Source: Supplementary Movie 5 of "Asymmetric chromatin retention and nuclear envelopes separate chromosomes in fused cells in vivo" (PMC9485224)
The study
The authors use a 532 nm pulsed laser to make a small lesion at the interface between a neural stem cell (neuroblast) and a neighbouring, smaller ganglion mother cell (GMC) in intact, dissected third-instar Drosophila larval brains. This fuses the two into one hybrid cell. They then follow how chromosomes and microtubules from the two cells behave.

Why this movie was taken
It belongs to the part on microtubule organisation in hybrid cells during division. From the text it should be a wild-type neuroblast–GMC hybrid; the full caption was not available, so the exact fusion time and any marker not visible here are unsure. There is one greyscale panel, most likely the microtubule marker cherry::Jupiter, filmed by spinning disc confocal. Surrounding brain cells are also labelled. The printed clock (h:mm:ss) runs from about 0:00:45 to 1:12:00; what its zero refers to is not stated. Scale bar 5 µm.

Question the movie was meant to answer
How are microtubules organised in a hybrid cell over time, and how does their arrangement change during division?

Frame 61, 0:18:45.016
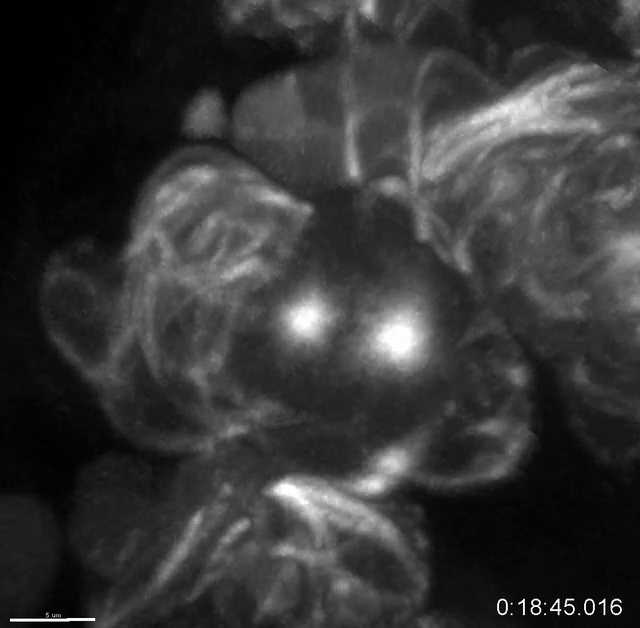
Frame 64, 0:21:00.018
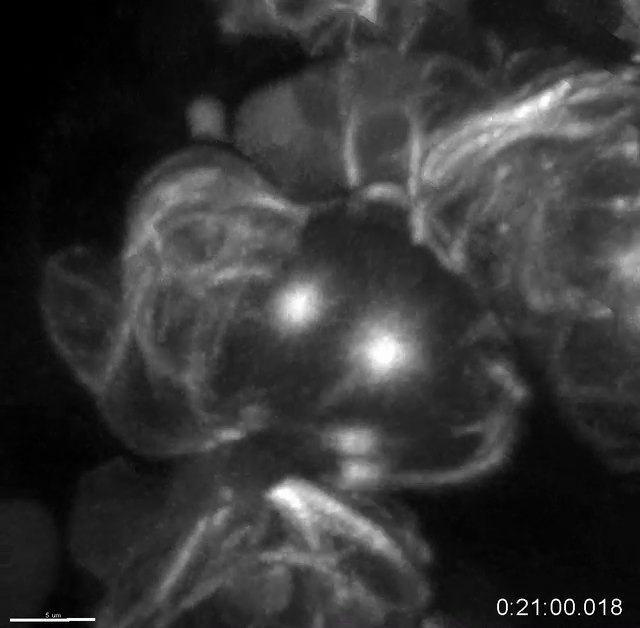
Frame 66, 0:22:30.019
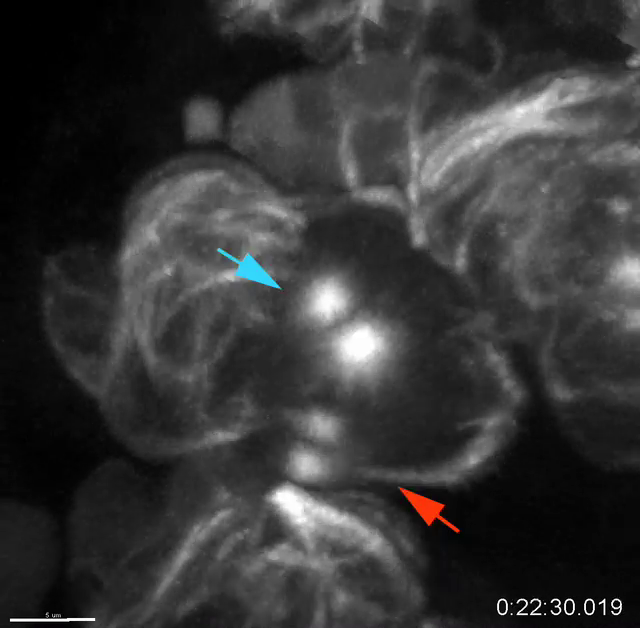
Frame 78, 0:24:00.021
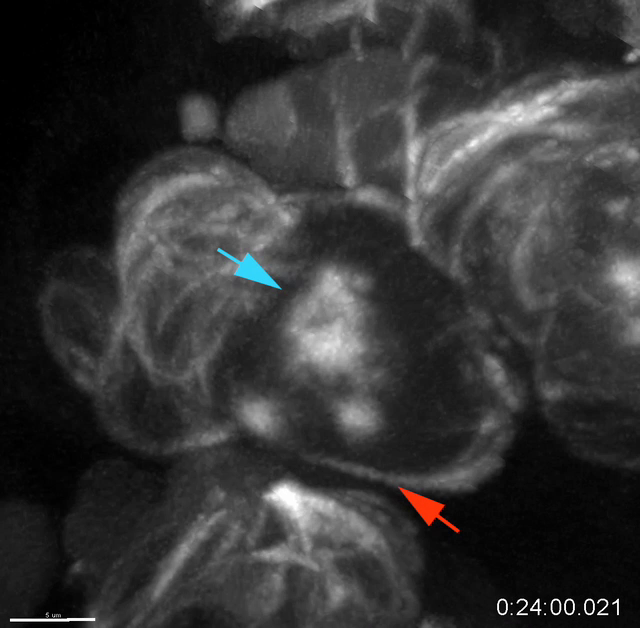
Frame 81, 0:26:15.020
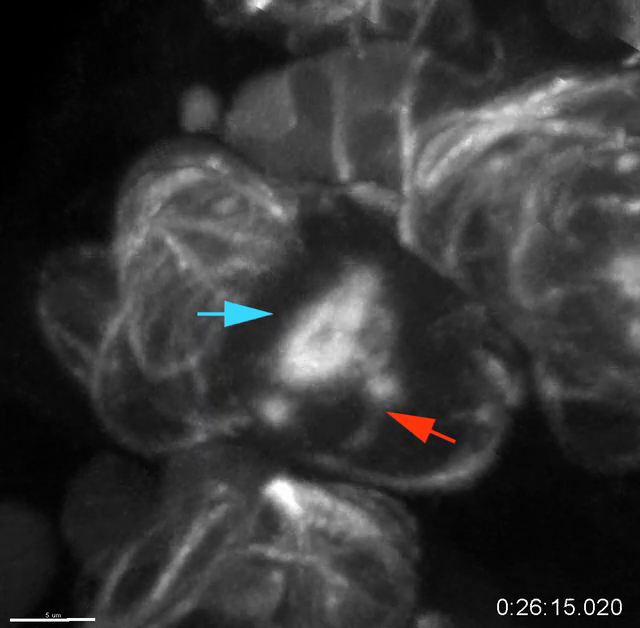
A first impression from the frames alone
First spindle forms at a steep angle to the axis of the centrosomes thought to build it. At 22:30 the line joining the two large asters slopes one way, with the asters only about 3 µm apart. By 25:30-26:15 the spindle axis slopes the other way, roughly 75-100° different in projection. At 24:00, in between, no poles can be seen in the irregular mass. The notes treat the mass as elongating but do not explain the change of axis. Possible readings are a fast rotation of the pair, separation through depth, or chromatin-driven assembly that sets its axis independently of the asters and captures centrosomes later. In unfused fly neuroblasts, centrosomes are usually well separated by envelope breakdown, so entering it with a close pair is itself unusual.

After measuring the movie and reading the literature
Spindle follows its swinging centrosomes, without any mismatch
In one fused fly brain stem cell the first spindle seemed to form at a steep angle to the centrosomes thought to build it, but a frame missing from the stills shows the centrosome pair already inside it, turning step by step toward its final axis.

Two limits come first. The movie is flat and has one channel, so centrosomes cannot be tracked in depth, and no centriole marker proves which centrosome sits at which pole.

When a fly neural stem cell divides, its two centrosomes become the poles of one spindle. The first reader saw the line between the two large asters and the spindle three minutes later slope in opposite directions, and asked whether the spindle had set its own axis.

The two slopes are real: 52° at 22:30 and about 121-137° by 25:30-26:15. But frame 77 (23:15), absent from the stills, shows both asters inside the newly formed microtubule mass and on its axis. Three measures then give a gradual turn, with no step above 27° per 45 s. The pair was already turning this way from 15:45, when it lay at -37°. Neighbouring cells rotate by only 0.8° over the whole period, and no frame is missing.

Some results do not fit a simple turn. The pair rotated the other way before 15:45, and the spindle turned back to about 95-105° after 27:00. The asters lose their outline at 24:00. At frame 80 two low-threshold measurements disagree with the rest (118° and 83°), probably because a GMC aster touches the mass. The 3.2 µm spacing follows 6.6 µm two minutes earlier, which suggests tilt in depth but cannot prove it.

In the other movies no spindle formed apart from its asters: 0 of 4 testable cells, 0 of 5 with this one. Large swings are seen in 2 of 4 hybrids, this cell and Movie 12 (about 90°, with scattered values while its mass is Y-shaped). Movie 4 turned about 43°, Movie 3 about 13° and unfused Movie 8 about 20°. Control Movie 2 cannot be tested.

The source paper concludes that hybrids build spindles from centrosomes, with neuroblast centrosomes paired together in 12 of 12 parallel-spindle hybrids. It shows centrosome tracks in Fig. 5a and Supplementary Fig. 5; the parallel-spindle example there has no large swing. It measures the angle between the two spindles, not the turn of the neuroblast pair. Of the papers opened outside it, PMC6138640 is nearest, on division-axis shifts in unfused neuroblasts.

So the independent-axis reading is not supported in this cell. A gradual turn of the pair, seen in projection, explains the change. Its cause, and any role of fusion, are untested.

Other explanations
1. Tilt through depth makes part of the projected turn. Likely as a component (about 60%, compatible with the best explanation). For: separation halves from 6.6 to 3.2 µm in 2 min 15 s. Untested: no z.
2. Chromatin-driven assembly sets the axis and centrosomes are captured later (about 6%). For: diffuse signal left of the pair at 23:15, and no outlined asters at 24:00. Against: both asters are already inside the mass on its axis at 23:15; the paper's asl mutant hybrids do not form clearly separated spindles (text).
3. Poles exchange or GMC asters build the first spindle (about 5%). Against: both GMC asters are visible apart from the mass at frames 77-80.
4. Splice, lost frames or drift (about 2%). Against: checks.

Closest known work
Nearest: PMC9485224 (the source, opened in part): same cells; shows NB centrosomes forming the NB spindle, with tracks. Left as new: only the measured size and course of the pair's swing in this cell.
PMC6138640 (opened, keyword passages): larval neuroblast division axes shift with a displaced last-born GMC, and spindles align with the moved apical crescent. Differs: compares successive divisions, no fusion, no course through spindle assembly.
PMC5706957 (opened, keyword passages): Dlg and GukH align the neuroblast spindle with polarity; spindle angles in stained brains. Differs: no rotation over time in the passages read.
PMC4958339 (abstract only): wing disc spindle angles vary widely in prometaphase and metaphase.

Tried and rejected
Jump between unrelated axes: rejected by frame 77 and intermediate angles. Splice or dropped frames: rejected. Drift of the field: rejected (a first attempt failed with a code error). Threshold effect: three thresholds agree within 13° for frames 66-81; the tip measure at the lower threshold fails at frame 80. Movie 12 was remeasured with coloured arrows and Cid excluded: 156-162° before, scattered 97-139° while the mass is Y-shaped (frames 245-257), then 99-114, about 75 and about 70°; the scatter means pole continuity there rests partly on viewing. Literature searches found no direct match.

